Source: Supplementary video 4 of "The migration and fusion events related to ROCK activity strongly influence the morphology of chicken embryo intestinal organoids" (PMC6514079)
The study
The authors isolate fragments of intestinal epithelium, with some accompanying mesenchymal cells, from 19-day-old chicken embryos, embed them in a 1:1 Matrigel mixture on porous culture inserts, and follow the forming organoids by time-lapse microscopy.

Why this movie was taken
To compare four independent cultures from one experiment. Top left: untreated (CON). Top right: Y-27632, 10 µM, an inhibitor of Rho-associated kinase (ROCK inh.). Bottom left: E. coli lipopolysaccharide, 1 µg/ml, a TLR4 ligand (LPS). Bottom right: both. Additions were made when the cultures were set up. Images are greyscale from an inverted microscope; no fluorescent marker is described. Recording began about 1 h after set-up, one image every 30 min. The clock runs from 0000 to 1:20, apparently days:hours (about 44 h, matching 89 frames). Scale bars in the lower panels, apparently 50 µm.

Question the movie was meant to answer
How do the number, size, shape and behaviour of the organoids over time compare among the four conditions?

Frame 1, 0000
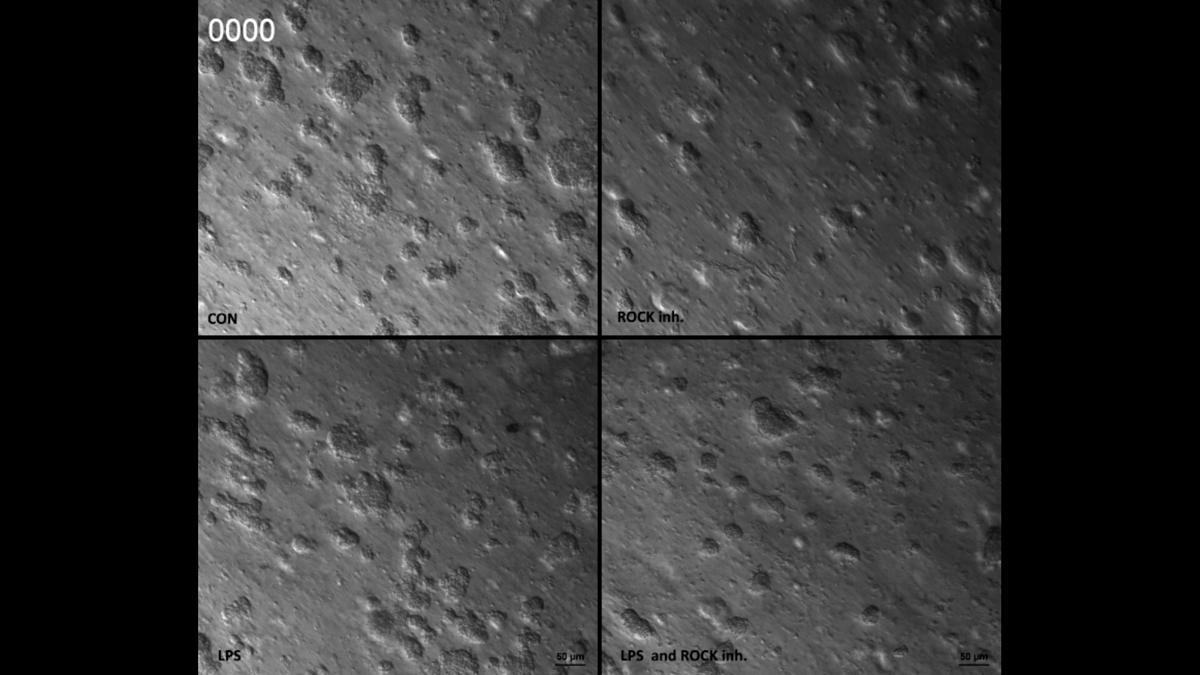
These cultures hold pieces of late-embryonic chicken intestinal epithelium, torn from their basement membrane and embedded in Matrigel, whose laminin-rich matrix stands in for it. In organoid cultures generally, such fragments round up and seal, the cells polarise with their apical sides inward, and fluid transport opens a lumen while stem and progenitor cells divide; mesenchymal cells can supply niche signals such as Wnt ligands. ROCK drives actomyosin contraction, which rounds and compacts cell groups but also promotes blebbing and death in detached epithelial cells. Y-27632 should therefore aid survival while loosening contractile control of shape. LPS tests whether TLR4, on epithelium or mesenchyme, alters growth or survival through inflammatory signalling.

About an hour after set-up, the tissue is still in fragments: granular, knobbly clumps, from roughly 25 to 80 µm across, lie among many single cells or debris. Individual rounded cells bulge from their edges, so the surfaces have not yet smoothed into a continuous epithelium, and no clear lumen is visible. The control and LPS fields start with more and larger clumps than the two inhibitor fields. That probably reflects seeding and field choice, although an early drug effect cannot be excluded, so later differences in number or size must be judged against these unequal starts.

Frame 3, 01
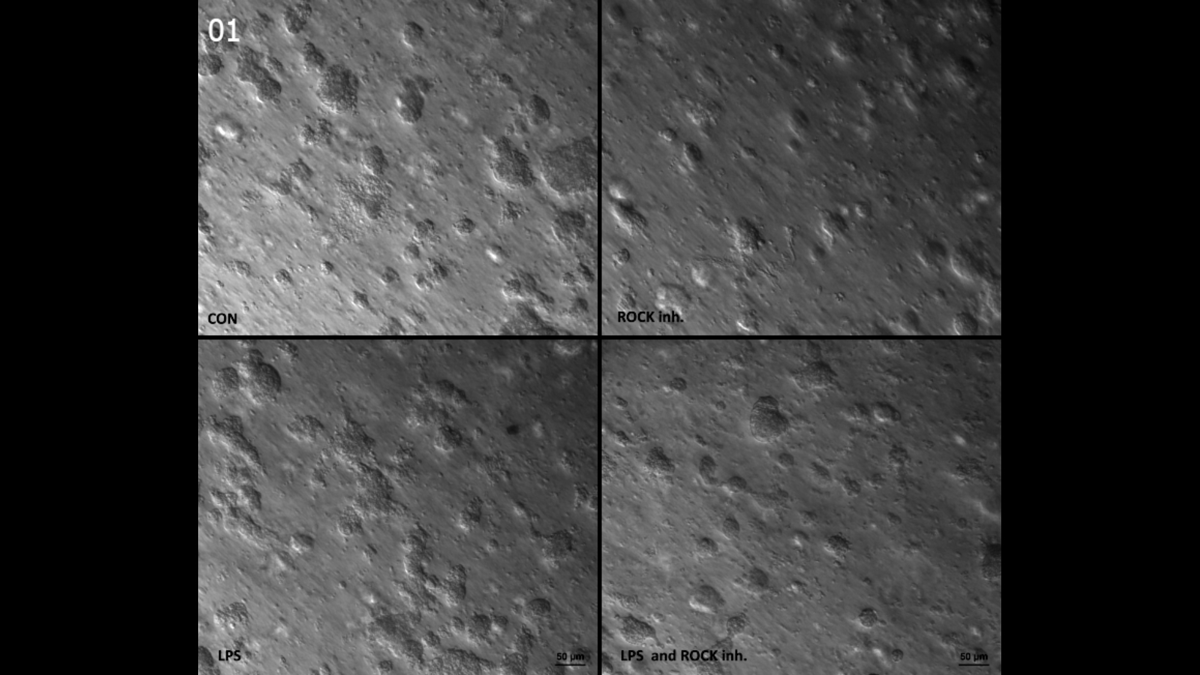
The fragments are starting to rearrange their cells within the first hour, each in its own way, and none yet shows a clear lumen. Under LPS, the elongated clump at the field's edge has become rounder and smoother, with most of the change already made in the first half hour. With LPS plus inhibitor, the largest clump also changes from irregular to rounder. Cadherin adhesion and cortical tension probably drive such rounding. Its appearance with Y-27632 present suggests that adhesion or residual contractility can suffice, though rotation of a clump could look similar.

Other tissue has not compacted: two large neighbouring LPS clumps now look looser and run together into an irregular chain, and a control patch remains a loose sheet of granular cells. Clumps also shift and change focus as the gel settles, so fusion is not established. An hour is too short for division to explain these changes, and no consistent treatment effect is visible.

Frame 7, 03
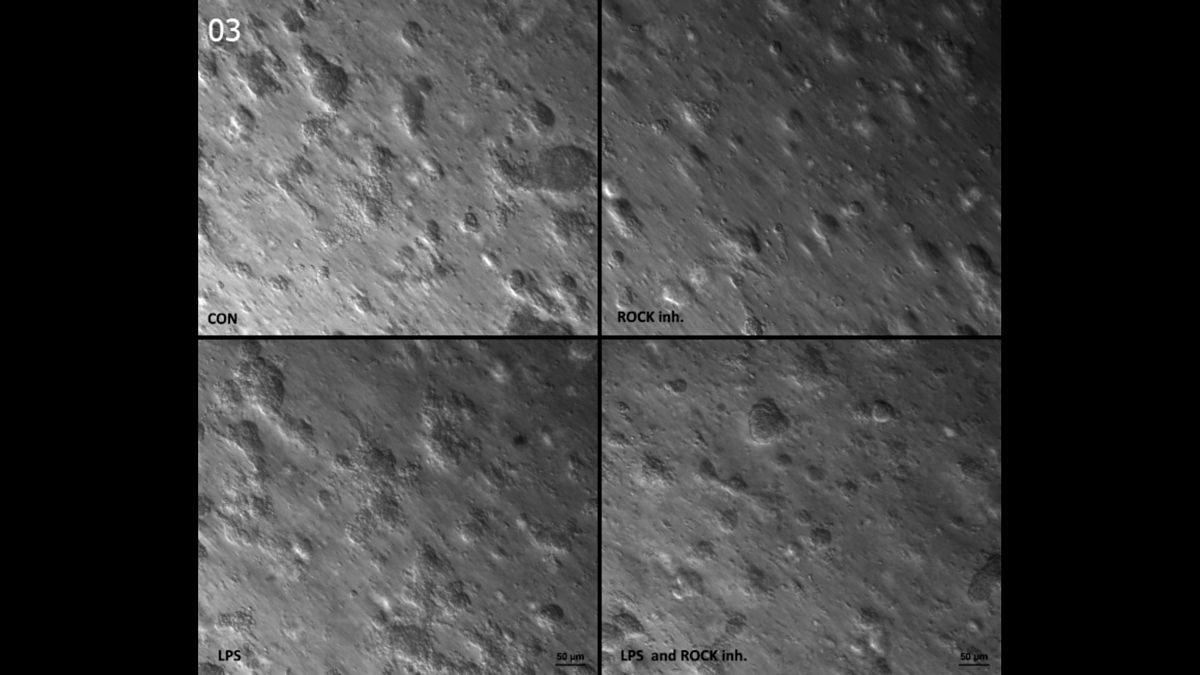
The fragments in the control and LPS cultures are joining their neighbours, so organoid number is already being set by aggregation. In the control, the clump beside the largest one draws out into a neck and becomes continuous with it, while the larger mass smooths into an oval. Under LPS, an arc-shaped clump and the ball beside it gather into one mass, mostly within the first hour, and a separate clump later forms a tail on the large edge clump. Migrating or pulling cells, perhaps including mesenchyme, probably bring pieces into contact, and cadherins then hold them. These repeated, progressive contacts strengthen the case for fusion, though overlap in depth remains possible.

In the two inhibitor fields, fragments mostly stay separate. With LPS plus inhibitor, the largest clump turns lobed, so its earlier rounding was not stable. Reduced ROCK contractility could explain both, but these fields began sparser. Joining also occurs without added LPS, and no clear lumen has opened.

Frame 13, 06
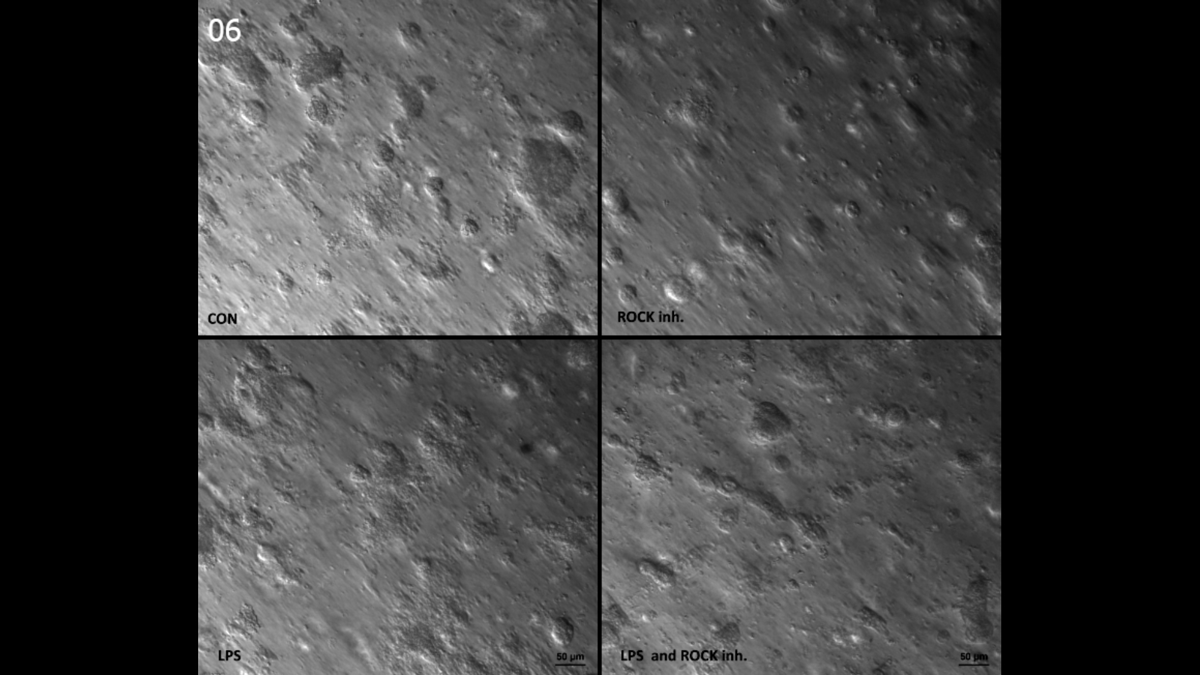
The control fragments are turning loose joins into compact tissue. The largest mass loses its neck within the first 90 minutes, then changes from a sideways oval to a smoother, more upright body about 100 µm across, with a smaller clump now against its edge. The neck's cells were probably drawn in by adhesion and ROCK-driven cortical tension, although rotation or a shift in depth may contribute. A granular clump nearby also rounds into a ball, while the loose central patch stays uncompacted.

With LPS alone, the large clumps gradually spread and lose their clear edges. This could be cell dispersal or death, but flattening or focus drift could look similar.

With LPS plus inhibitor, small clumps become linked along a cord that lengthens progressively. Elongating mesenchymal cells or a strained tract of gel could form it. This weakens my suggestion that ROCK inhibition keeps fragments apart. Fragments under inhibitor alone stay mostly separate, some appearing rounder, and no clear lumen is visible in any culture.

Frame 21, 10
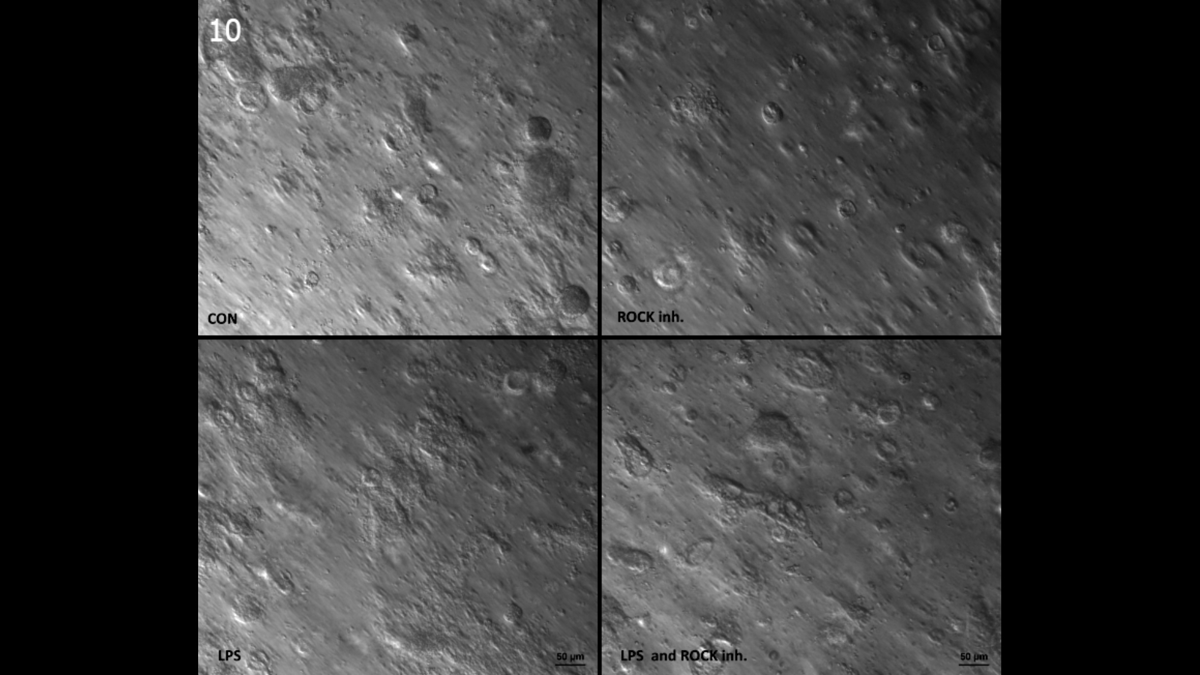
Small fragments in the control and both inhibitor cultures are becoming cyst-like, the first sign that their cells may be forming closed epithelia. Granular clumps gain a smooth rim around a paler centre, mostly from about clock 08. Probably the cells seal, polarise and start moving ions and water inward, opening a lumen, though a focus shift can also make a ball look ringed. With Y-27632 present, full ROCK activity seems unnecessary for this step.

In the control, the small clump beside the largest mass rounds into a smooth, separate ball rather than merging, while the mass itself loses its sharp edge, so its compaction is not clearly lasting.

With LPS plus inhibitor, the clump at the cord's end is drawn in, the cord shortens slightly, and its pieces turn into a cluster of vesicle-like bodies along it. Residual contractility, cell migration or gel recoil could pull them in. A neighbouring clump beyond the other end, never visibly attached, becomes a ringed oval.

With LPS alone, the large tissue stays diffuse, but a few ringed bodies at the field's margins argue against a complete block.

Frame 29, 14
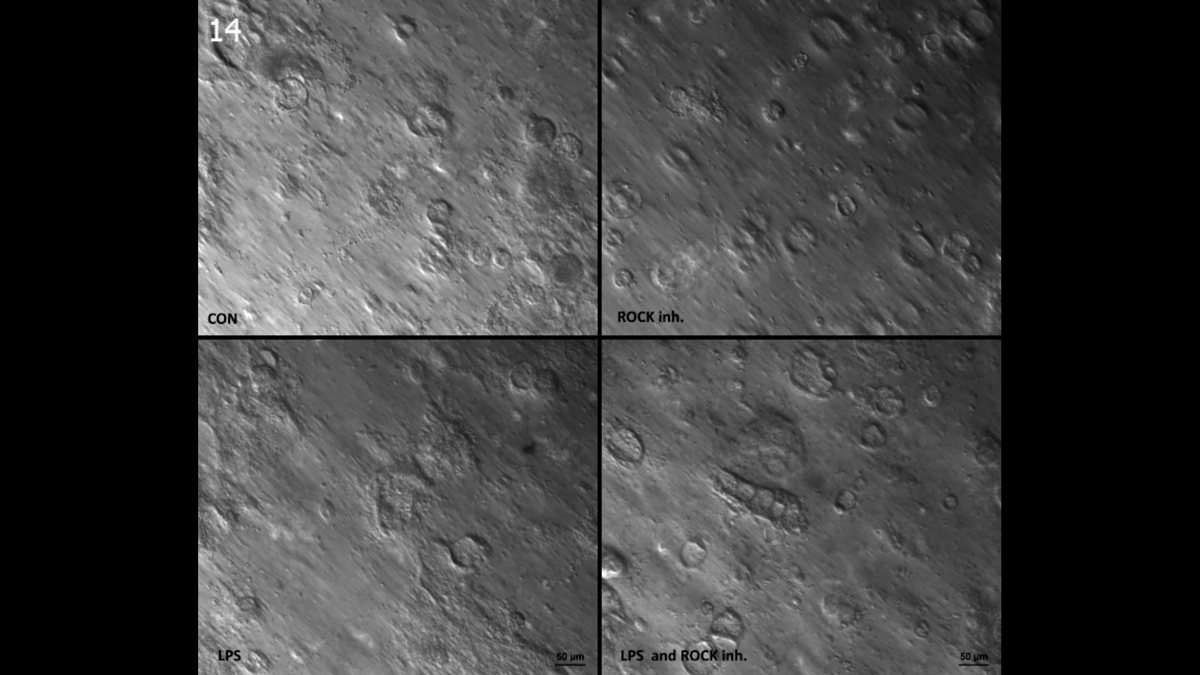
The cultures are now making larger organoids by joining small cysts. Next to the upper clump in the control, two ringed bodies approach, touch at about clock 12, and by clock 13 share one outline roughly 55 µm across. The lines still inside are probably the apposed epithelial walls, which must rearrange before the lumens can connect. Joining of this kind enlarges an organoid within hours, without needing division.

With LPS plus inhibitor, the former cord cluster first resolves into a row of distinct vesicles, then acquires a smooth common contour with partitions inside. Cell adhesion and remaining contractility probably suffice for this despite Y-27632. The largest clump there spreads into a pale, blurred mass well over 100 µm wide, perhaps loosening or leaving focus. Under inhibitor alone, separate cysts look sharper, a loose granular clump persists, and one ringed body becomes obscured by granular tissue.

With LPS alone, the diffuse central tissue regains defined edges and a rimmed, rounded body emerges beside it, so my suggestion of dispersal or death is weakened. Delayed compaction or focus drift now fits better. The largest control mass keeps blurring, possibly because it has left focus.

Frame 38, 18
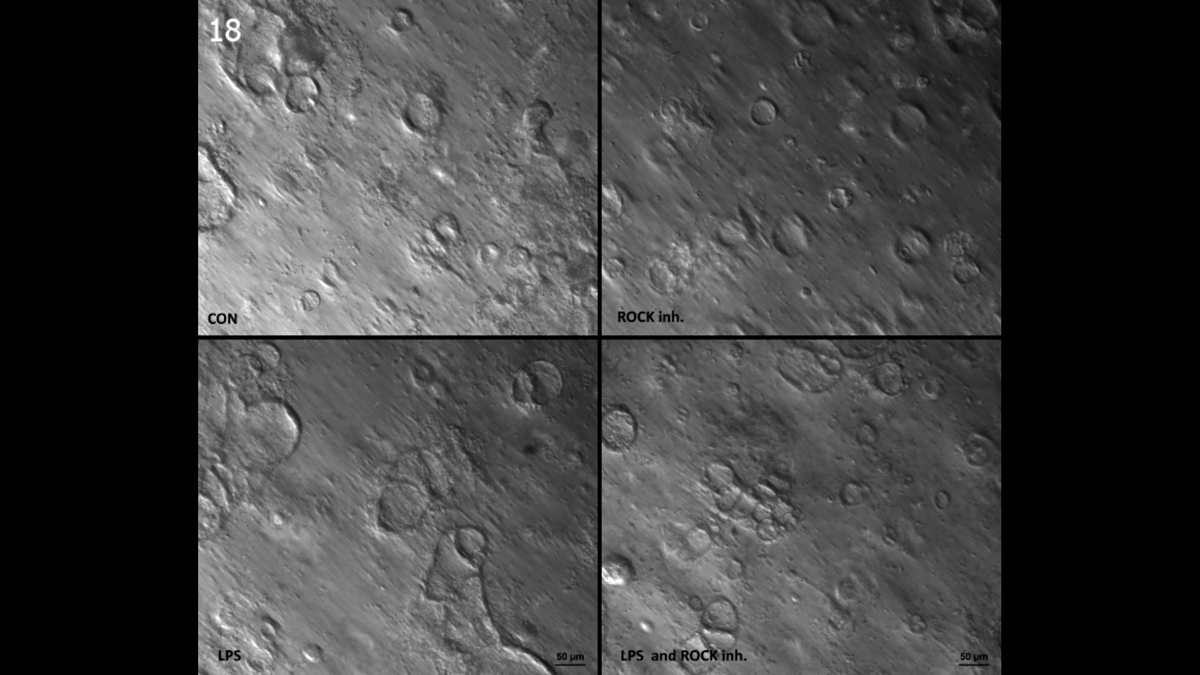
Under LPS, the large tissue is turning into smooth-walled sacs, so TLR4 ligand is not preventing epithelial closure. One vesicle bulges from the edge mass, mostly between clocks 16 and 18, to roughly 110 µm across. The body beside the central tissue becomes continuous with an elongated sac whose long, even wall emerges progressively. Two neighbouring cysts also come to share one rounded outline, with a partition remaining. Inward ion and water transport probably inflates these lumens, while joining supplies extra wall. Tissue moving into focus may exaggerate the growth.

The control forms similar large, sharply bounded sacs at its margins, and one partitioned cyst becomes a smooth ball, perhaps as its internal wall opens, or simply by rotating. Under inhibitor alone, cysts stay mostly separate and smooth, and one enlarges modestly.

With LPS plus inhibitor, the row loosens into a grape-like cluster of distinct vesicles. My earlier reading of its common contour as stable joining was therefore premature; reduced ROCK-driven tension may hinder compaction into one organoid.

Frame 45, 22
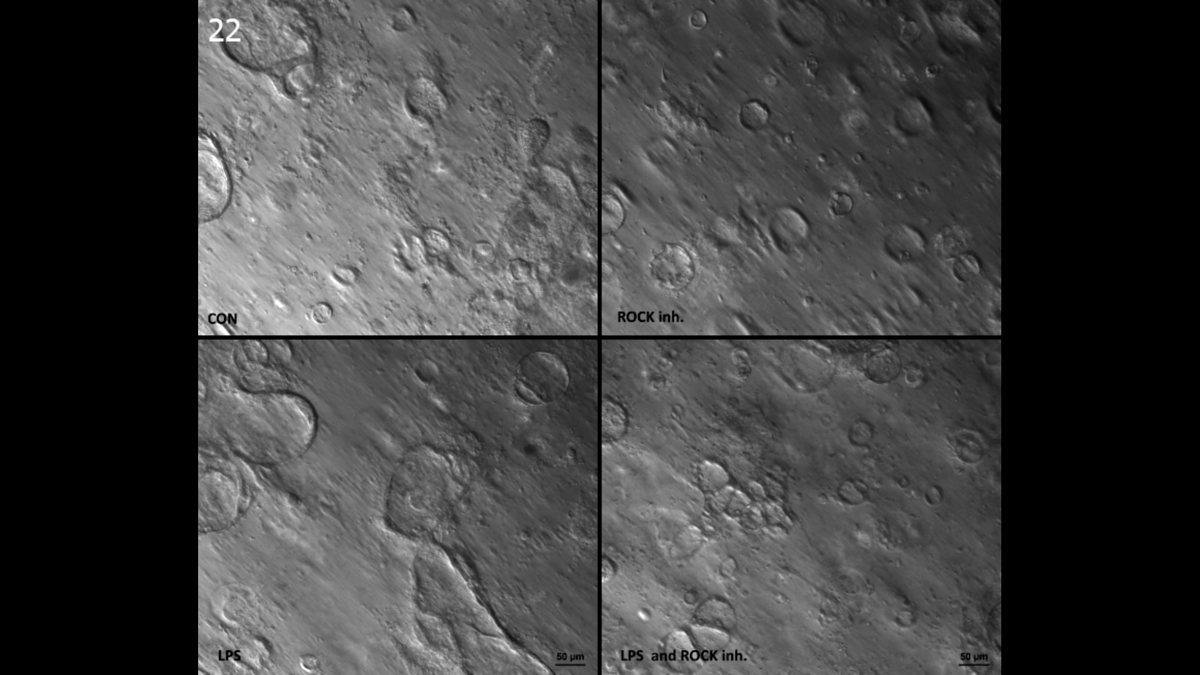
The larger organoids in the control and LPS cultures are consolidating, as neighbouring cysts become chambers of common sacs. Under LPS, the paired cyst grows from about 85 to 95 µm while its dividing wall shrinks to a low arc, as expected if the lumens are connecting, though rotation could hide a wall. The central tissue becomes one smooth sac roughly 150 µm across, and the round cyst at the tip of the elongated sac is absorbed by about clock 21, leaving internal folds. In the control, a clustered mass likewise becomes a broad sac with one small cyst attached. Fluid pressure and cell rearrangement probably drive this.

Under inhibitor alone, the ringed body that had been obscured by granular tissue re-emerges as a rimmed ball of about 80 µm, its contents still lumpy. Cells around it have either compacted onto it or moved out of the light path; a second loose granular clump elsewhere stays uncompacted. With LPS plus inhibitor, the grape-like cluster keeps its separate vesicles. That fits weakened contractile merging, but it is a single cluster in a sparser field.

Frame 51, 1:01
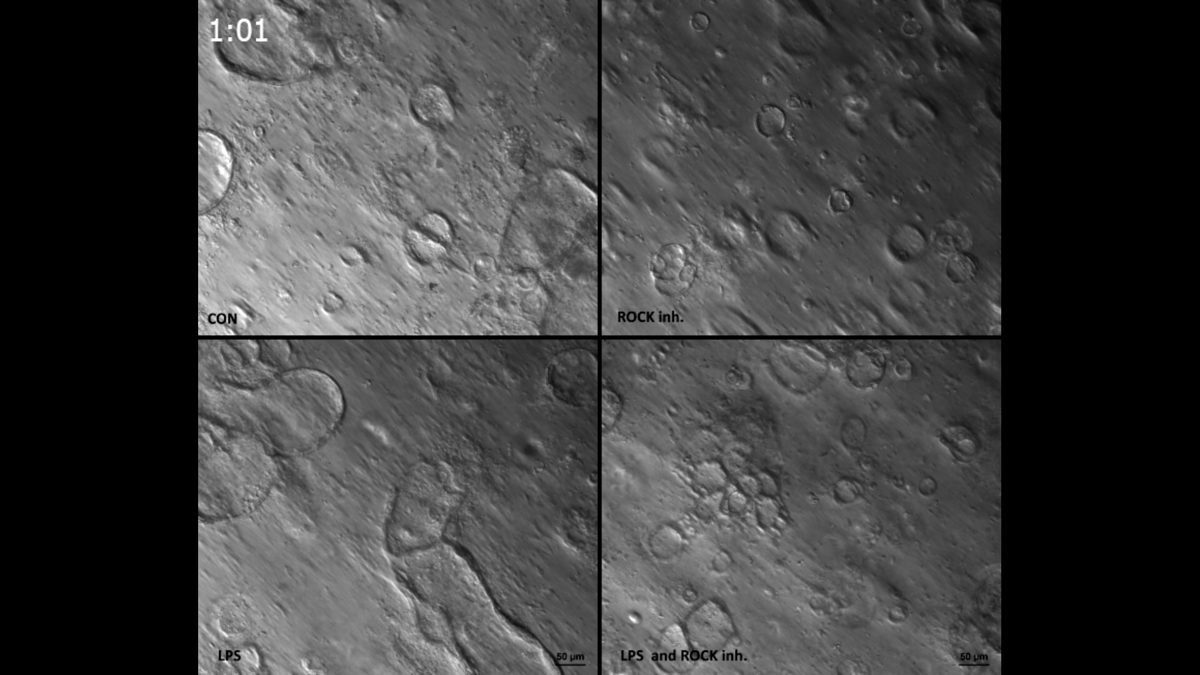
The control and LPS cultures are still building large sacs by closing and joining smaller units. In the control, a small ringed cyst and the granular clump touching it round up together, and by about clock 1:00 they share an outline roughly 80 µm across, split by a straight wall. Two pressurised lumens pressed together would flatten that wall. The neighbouring loose mass gains a long, smooth wall, becoming a sac over 150 µm across.

Under LPS, the edge vesicle bulges steadily outward, from about 120 to 145 µm, as expected from continued fluid entry. The elongated sac broadens and its tip blunts against the central sac, which narrows abruptly around clock 23; leakage, contraction or a focus shift are possible causes.

With LPS plus inhibitor, lumens also merge. Two stacked chambers of a group near the field's edge lose the wall between them from about clock 23 to 1:00, leaving one chamber of roughly 80 by 95 µm, while the wall to a third chamber stays. Strong ROCK activity is therefore not required; in MDCK cysts, where pressure drives fusion, lumens also fuse when myosin is inhibited (PMC12238380). Under inhibitor alone, the rimmed ball shows several chambers whose walls change direction every half hour, probably because it rotates.

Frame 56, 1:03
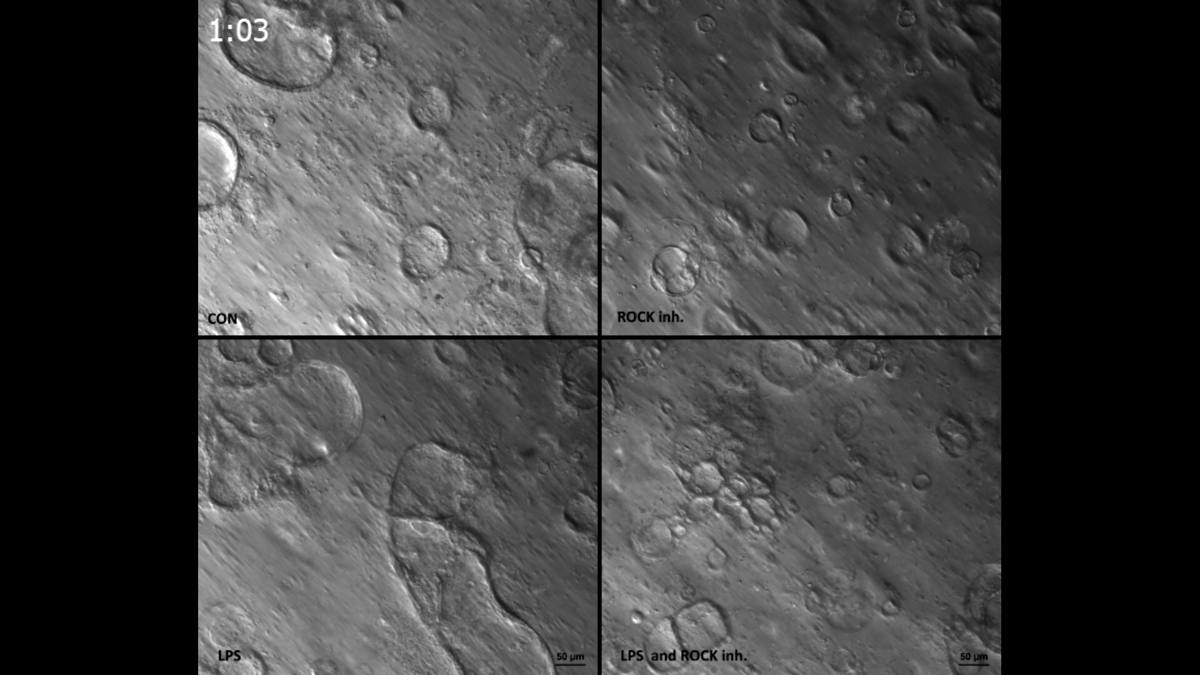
The control and LPS cultures are still merging and inflating their epithelial sacs. In the control, the newly paired cyst loses its straight dividing wall by about clock 1:02 and stays a smooth oval of about 80 by 95 µm. The apposed epithelia have probably opened and retracted, joining the lumens, although rotation could turn the wall face-on.

Under LPS, the edge vesicle pushes out steadily by roughly another 30 µm, while the sac beside it loses its smooth rim and the border between them fades. Joining or collapse with fluid passing into the vesicle could explain this, as could defocus. The central sac, crumpled at 1:01, widens into a smooth dome, so its earlier narrowing was reversible and could reflect leakage followed by resealing and refilling. A thin wall still separates it from the elongated sac, so contact alone does not ensure fusion.

Under inhibitor alone, the rimmed ball shows first one large chamber and then two, with small ones at its edge. A turning, several-chambered body would look like this, so lumens cannot be counted from single views. Under LPS plus inhibitor, the grape-like cluster persists, and the newly merged chamber near the field's edge stays single.

